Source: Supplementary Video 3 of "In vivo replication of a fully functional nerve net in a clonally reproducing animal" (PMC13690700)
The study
The freshwater polyp Hydra vulgaris (strain AEP) reproduces asexually by budding: an outgrowth of the parent's body develops into a new polyp and then detaches. The authors follow how the nerve net and behaviours of the bud arise, using transgenic reporters, calcium imaging, ablation of neurons and behavioural recordings.

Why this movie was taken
It belongs to the description of spontaneous contractile behaviour in budding polyps. It shows one parent polyp (larger) with a late-stage attached bud (smaller; stage TP6, when the bud's tentacles elongate and a constriction appears at its base). It is a single colour view on a dark background, with no stimulus described and no fluorescent marker evident. The animal is presumably unablated and wild-type, but this is not stated for the clip. The authors score a contraction by body column shortening, lateral expansion and tentacle retraction. Behavioural recordings were made at 18 °C, some at 0.1 frames per second; whether that rate applies here is unsure. No clock or scale bar is visible.

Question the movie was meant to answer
Do the parent and the attached bud contract during the recording, and how do their movements relate in time?

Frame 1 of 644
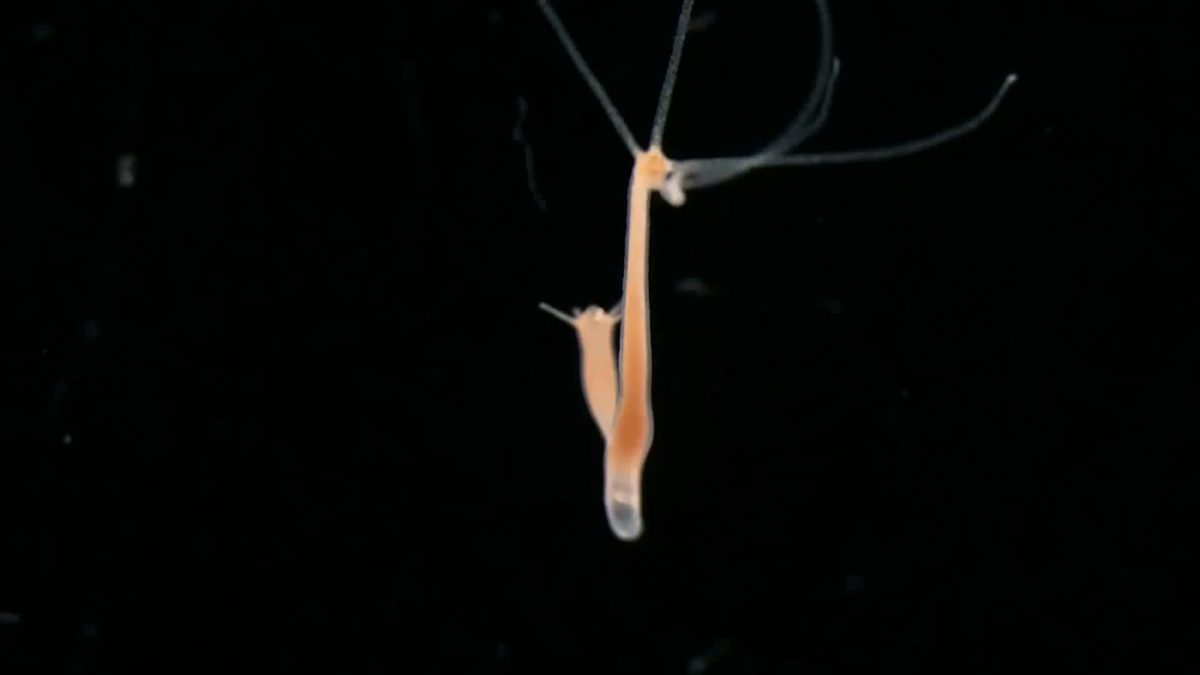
Both polyps are relaxed and elongated, so this frame serves as the resting state between contractions. The parent's column is long and slender, with thin tentacles extended far from the head. Its lower gastric region is fuller and more densely coloured, probably from food pigment in the endoderm, above a pale peduncle and basal disc. The bud joins the parent just above the peduncle. It already has its own column and mouth cone with a ring of short tentacles, and its base tapers toward the junction, as expected at TP6.

In Hydra generally, the body wall is two layers of epitheliomuscular cells around a fluid-filled gut. Ectodermal muscle processes run lengthwise and shorten the column, while endodermal ones run around it and help extend it. Bursts of firing in the contraction-burst (CB) neurons excite the ectoderm, and gap junctions help spread activity, so the whole column shortens together.

The bud's layers arise continuous with the parent's, yet it is assembling its own nerve net. The movie therefore asks whether the bud contracts with its parent, by conduction or mechanical pull across the junction, or on its own rhythm. One still frame cannot separate these, nor show whether the nets are connected.

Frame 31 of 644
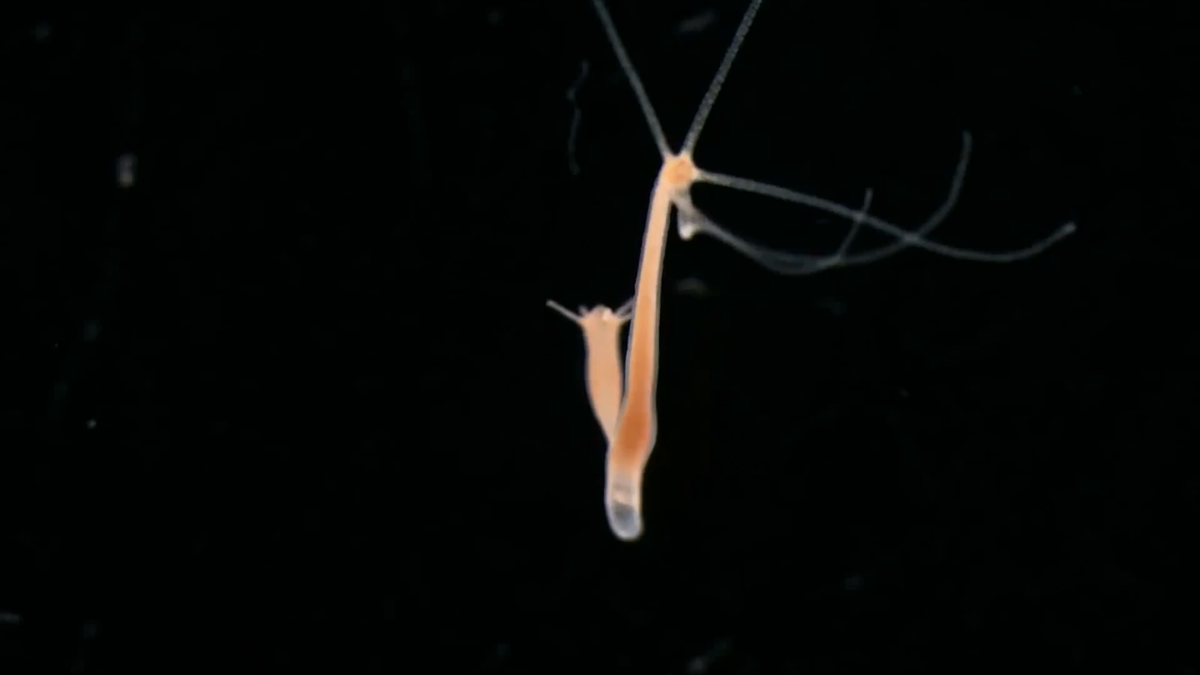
Neither polyp contracts in this interval; the relaxed state persists while the parent's column leans slowly and steadily away from the bud. Its length and width barely change from head to basal disc, and its tentacles stay long as those on the side away from the bud swing toward the foot. A CB burst would shorten the column and pull in the tentacles, so the ectoderm has probably not been excited as a whole.

The parent could bend by shortening longitudinal muscle processes along one side. However, loose particles well away from the animal drift in the same direction, so a weak water current probably contributes, and the lean cannot be counted as neural output.

The bud keeps its length and short, spread tentacles, and shifts only slightly with the parent's lower column. That small shift fits passive carriage at the junction. It shows the two bodies are mechanically coupled but says nothing about shared nerve activity.

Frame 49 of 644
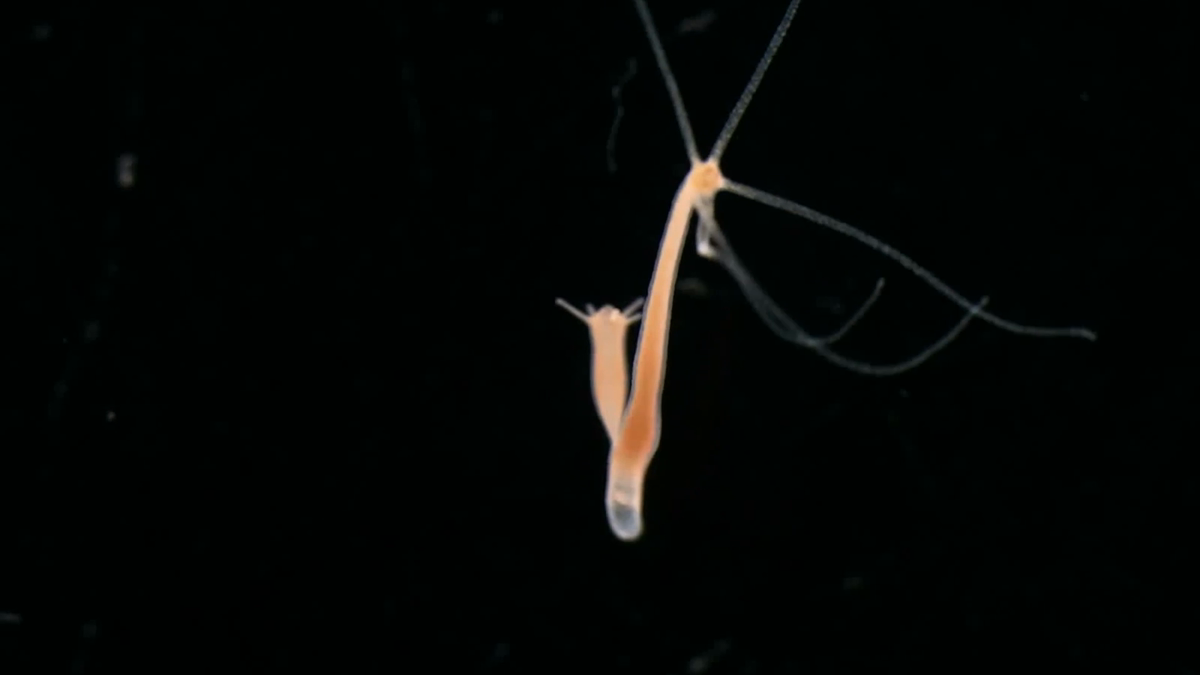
Neither polyp contracts in this interval either. The parent keeps leaning away from the bud while its column stays long and slender, so there is still no sign of a CB burst exciting the whole ectoderm. The basal disc stays put and displacement grows toward the head, as expected of a flexible column anchored at its foot. A loose filament and a small particle still drift the same way, so water movement remains a likely cause, though one-sided muscle shortening could add to it.

The parent's tentacles on the side away from the bud swing further toward the foot than the head's tilt alone explains, while the two pointing forward mostly travel with the head. The swinging tentacles stay extended, so this is not retraction; local flow, settling or weak tentacle muscle activity could each produce it.

The bud tilts slightly the same way without shortening, and its tentacles stay spread. Passive carriage or the same current would suffice, so its timing relative to the parent remains untested.

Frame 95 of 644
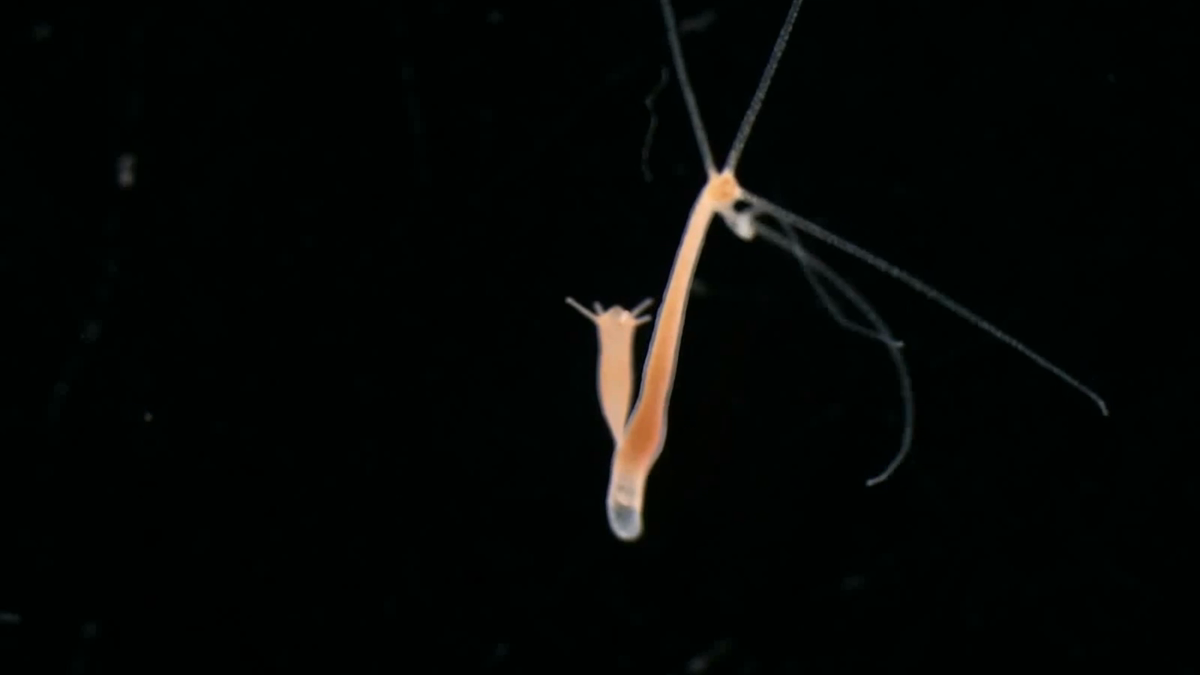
The parent's column shortens very slightly and, late in this interval, the parent moves some of its tentacles, probably by local muscle action. At first the tentacles on the side away from the bud keep sinking slowly toward the foot. Then the bases of the two lower ones swing abruptly outward, together with a short, bright-tipped structure under the head, perhaps a contracted or foreshortened tentacle. The drifting particle shows no matching jump, so flow alone explains this poorly. The bases lead while one long tentacle bows and its tip trails back toward the foot, as if dragged through water by its base.

In Hydra, tentacles have their own longitudinal ectodermal muscle and can move without a CB burst. Here the parent's column loses only about 2% of its length, mostly before the tentacle swing, and its other tentacles stay extended. Weak longitudinal muscle tone could do this, but so could a small tilt out of plane, so it is not a clear contraction.

The bud neither shortens nor pulls in its tentacles. With no whole-body contraction yet, parent–bud timing remains untested.

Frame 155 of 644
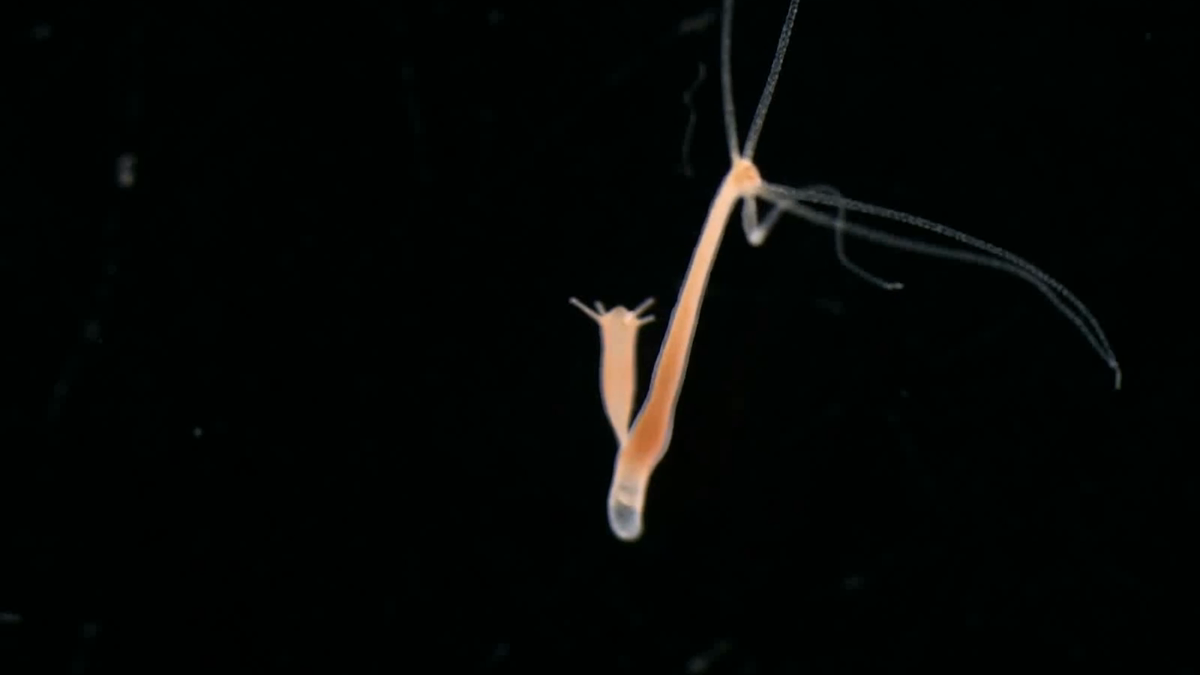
The parent's column lengthens by about 5% and becomes slightly thinner, the opposite of a contraction. A stiff column tilting further about its foot should lower its head, yet the head rises as it moves away from the bud, gradually and without any pulse, while the curve below it straightens. Movement toward the image plane would lengthen the outline without thinning it, so real extension is likelier: the ectoderm relaxes while endodermal circular muscle processes probably squeeze the fluid-filled column.

The parent's outer tentacles finish the swing begun earlier. The bowed one straightens progressively until it lies alongside its neighbour, its tip following its base as expected from drag, while a thinner one arches near its base. The bright-tipped structure under the head opens into a V, so it is more likely a sharply folded tentacle than a contracted one. Drifting debris shows that flow still contributes to these movements.

The bud keeps its length and spread tentacles, with no visible response to the parent's tentacle activity or extension. Contraction timing remains untested.

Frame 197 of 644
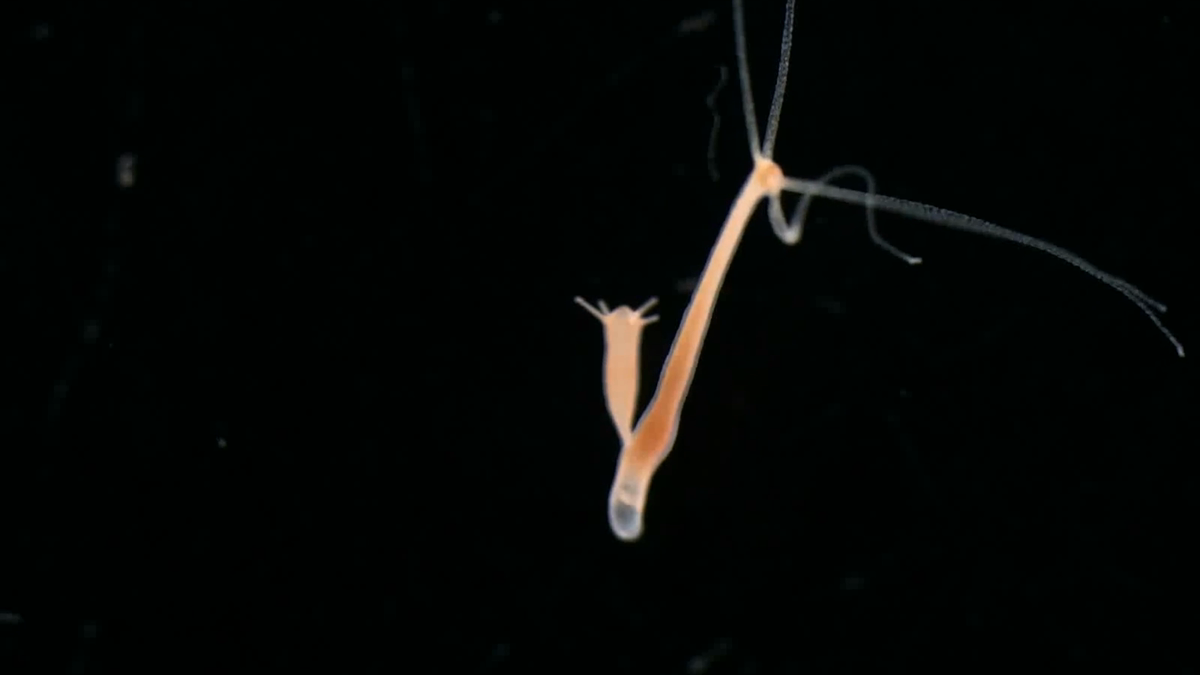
Neither polyp contracts here; the parent continues its slow extension, gaining about another 2% in length and thinning slightly as it leans further from the bud about its fixed basal disc. Its ectodermal muscle is therefore probably still relaxing against endodermal squeeze, with no burst of CB neurons. Its head moves sideways about as far as the loose filament and small particle, and just as steadily, so the current probably accounts for much of the lean.

The parent's two long outer tentacles lift headward and straighten, reversing their earlier sinking. Their tips travel outward farther than either the head or the particles, so relaxing and extending tentacle muscle may contribute, though flow near the tentacles could differ. The bright-tipped V and the thinner arch now look continuous, so they are probably one looped tentacle rather than the two I described before. Its arch rises while its fold persists.

The bud keeps its length and spread tentacles, tilting only minimally at its junction. Neither body yet provides a contraction whose timing can be compared.

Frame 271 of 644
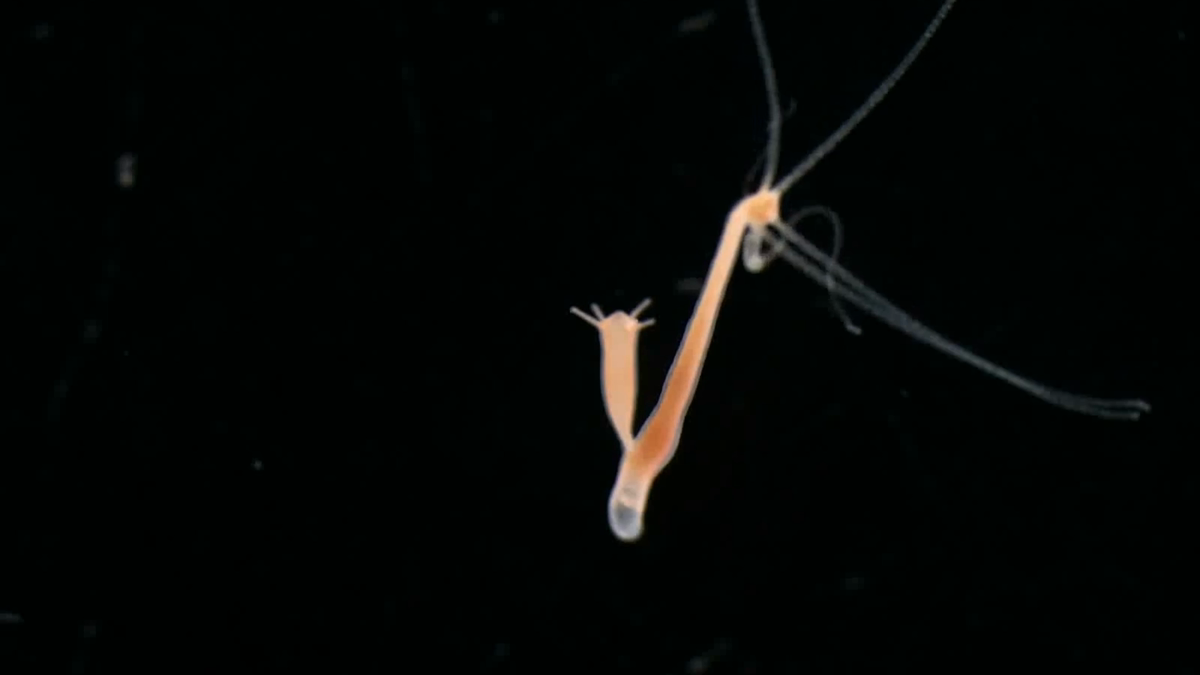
The parent shortens weakly but suddenly, then nods, and the bud does not join in. Early in the interval the parent's column loses about 5% of its length in a few quick steps, its head dropping and jerking back toward the bud against the drift. It then sinks more slowly to about 8% shorter and becomes several percent wider. Widening is what a fluid-filled tube should do when its longitudinal ectodermal muscle contracts, and tilt out of plane would not cause it. The parent's tentacles stay long, so this is at most a weak, partial contraction, not a full CB burst with retraction.

A bend then sharpens just below the head, turning it outward and footward, probably because longitudinal muscle on the outer side of the upper column shortens more. In other Hydra, nodding goes with firing of neurons at the tentacle bases (PMC10942621). The outer tentacles and one forward tentacle rotate the same way, carried by the head, and the looped tentacle draws closer but keeps its fold. By the end the column has begun to lengthen again.

The bud's junction moves slightly toward the foot and the bud follows passively at unchanged length, so the parent's shortening did not visibly spread across the junction.

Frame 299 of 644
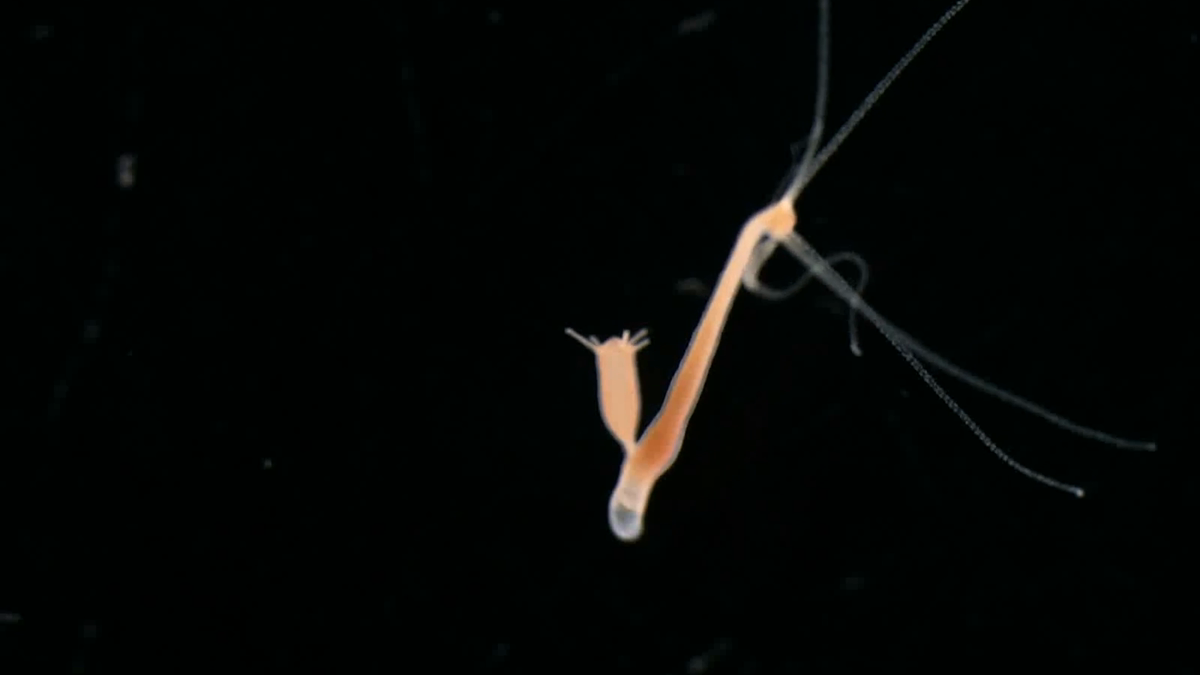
The bud contracts partially by itself, a stronger shortening than the parent's weak one in the last interval. Its ectodermal longitudinal muscle has probably been excited. Its column holds its length at first, drops by about 14% in a quick run of steps midway, then shortens only a little more. It ends roughly a sixth shorter and a fifth broader at mid-column, as expected when a fluid-filled tube shortens; tilt out of plane would not widen it. Its tentacles crowd slightly at the head but are not pulled in, so retraction is incomplete.

The parent does not match this. Its head only sinks gradually, its column length changes by no more than about 1% and its tentacles stay long. The bud's junction barely moves, so mechanical pull explains the shortening poorly. The bud can therefore contract while attached, at a moment when the parent does not, probably through its own nerve net or local epithelial excitability. In other work, late buds already carry the innexin-2 peduncle neurons proposed as a contraction pacemaker in adults (PMC3882753). The parent's weak shortening came earlier, so a delayed influence cannot be excluded.

The parent's looped tentacle opens and one outer tentacle swings toward the foot without shortening, by drift or local muscle action.

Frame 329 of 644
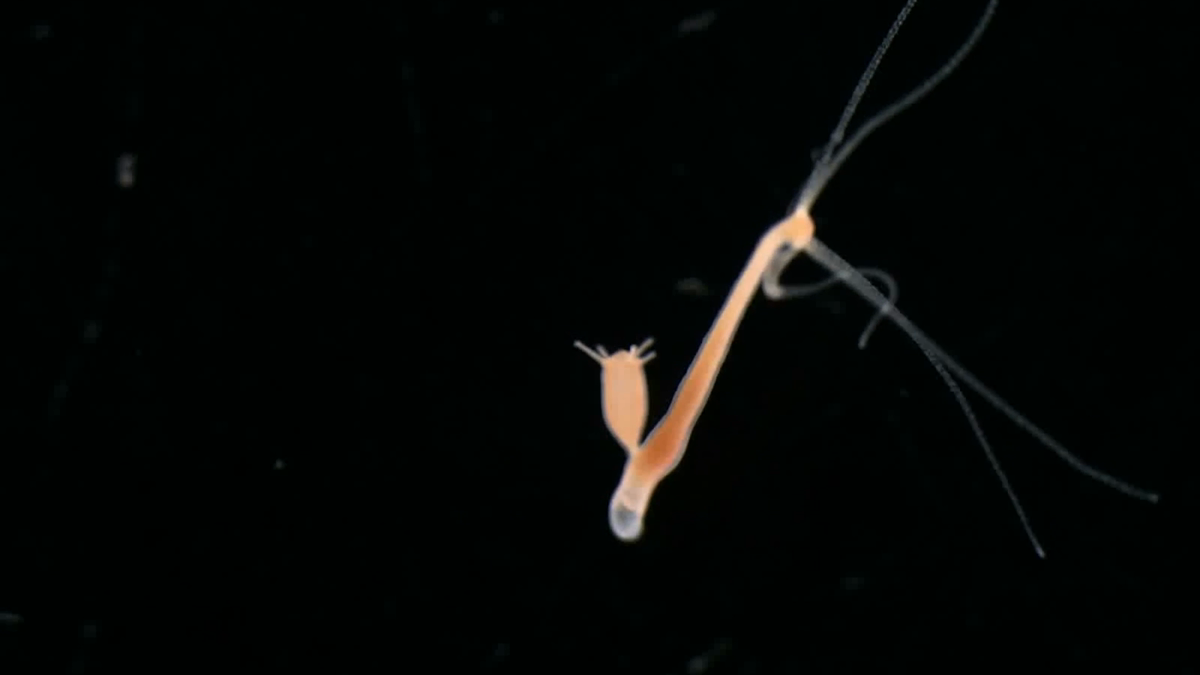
The bud contracts further, losing nearly another tenth of its length, so its ectodermal muscle has probably been excited again before relaxing. It shortens slowly at first, then its head drops in one small step midway through the interval while its junction moves much less, and the column ends broader and rounder, about a quarter shorter than before contraction began. Stepwise shortening without recovery between steps resembles the summed pulses of a contraction burst in adult Hydra, but the movie does not show firing. The bud's tentacles remain spread, so contraction is still partial.

The parent makes no matching step: it leans gradually away from the bud at nearly constant length, again supporting contraction confined to the bud.

The parent's two forward tentacles swing in opposite directions and cross, while the beaded-looking lower one sweeps footward without shortening. A uniform current would not produce the crossing, so local tentacle muscle probably contributes, although flow could differ with depth.

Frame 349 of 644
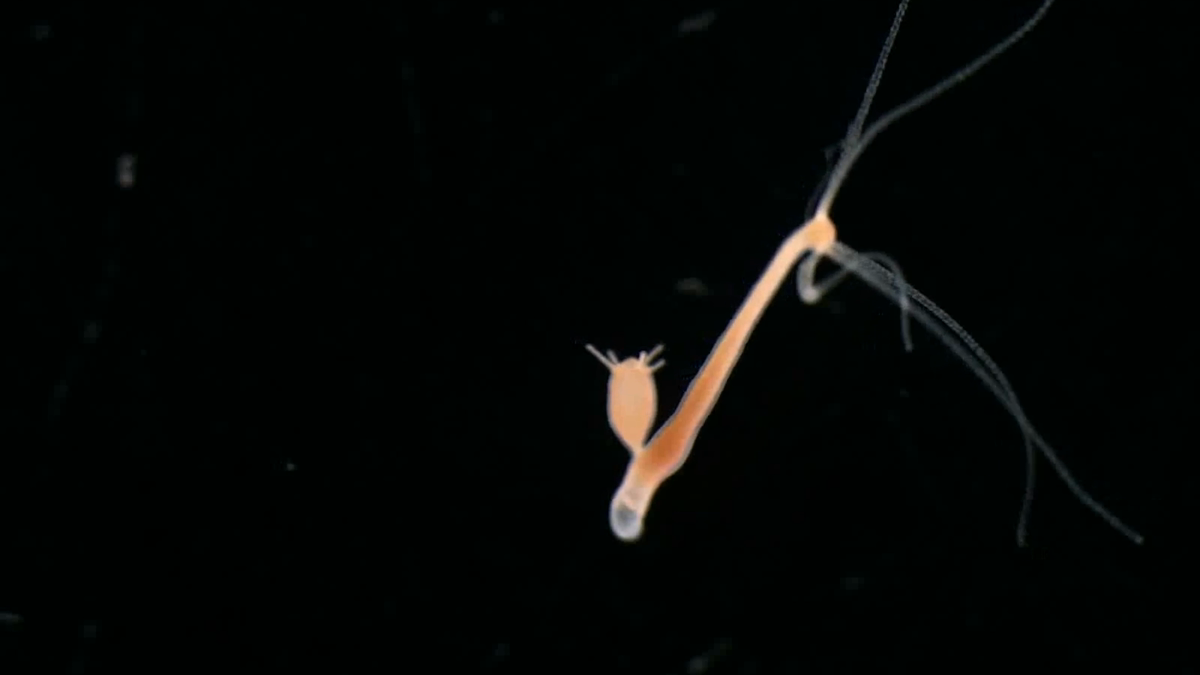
The bud keeps contracting: its column loses about another 8% and rounds up, so its ectodermal muscle is still being excited or is building tone, and has not begun to relax. Its head sinks toward the junction in small increments that are hard to separate from a slow creep. Its tentacles remain spread, so this is still a partial contraction.

The parent does the opposite. Its column lengthens by about 2% as the bend below its head opens, so its longitudinal muscle is probably relaxing from the earlier nod while the bud's tightens. It leans further from the bud over its fixed foot. Its head travels nearly twice as far as the drifting particle, which the straightening could partly explain, though flow could be faster there.

The parent's beaded tentacle swings headward along its inner part and crosses its neighbour, which sinks footward. Its outer part bows and trails, the base-led pattern seen earlier, which again suggests local tentacle muscle. Both stay long, so these movements are not the retraction that accompanies a whole-body contraction.

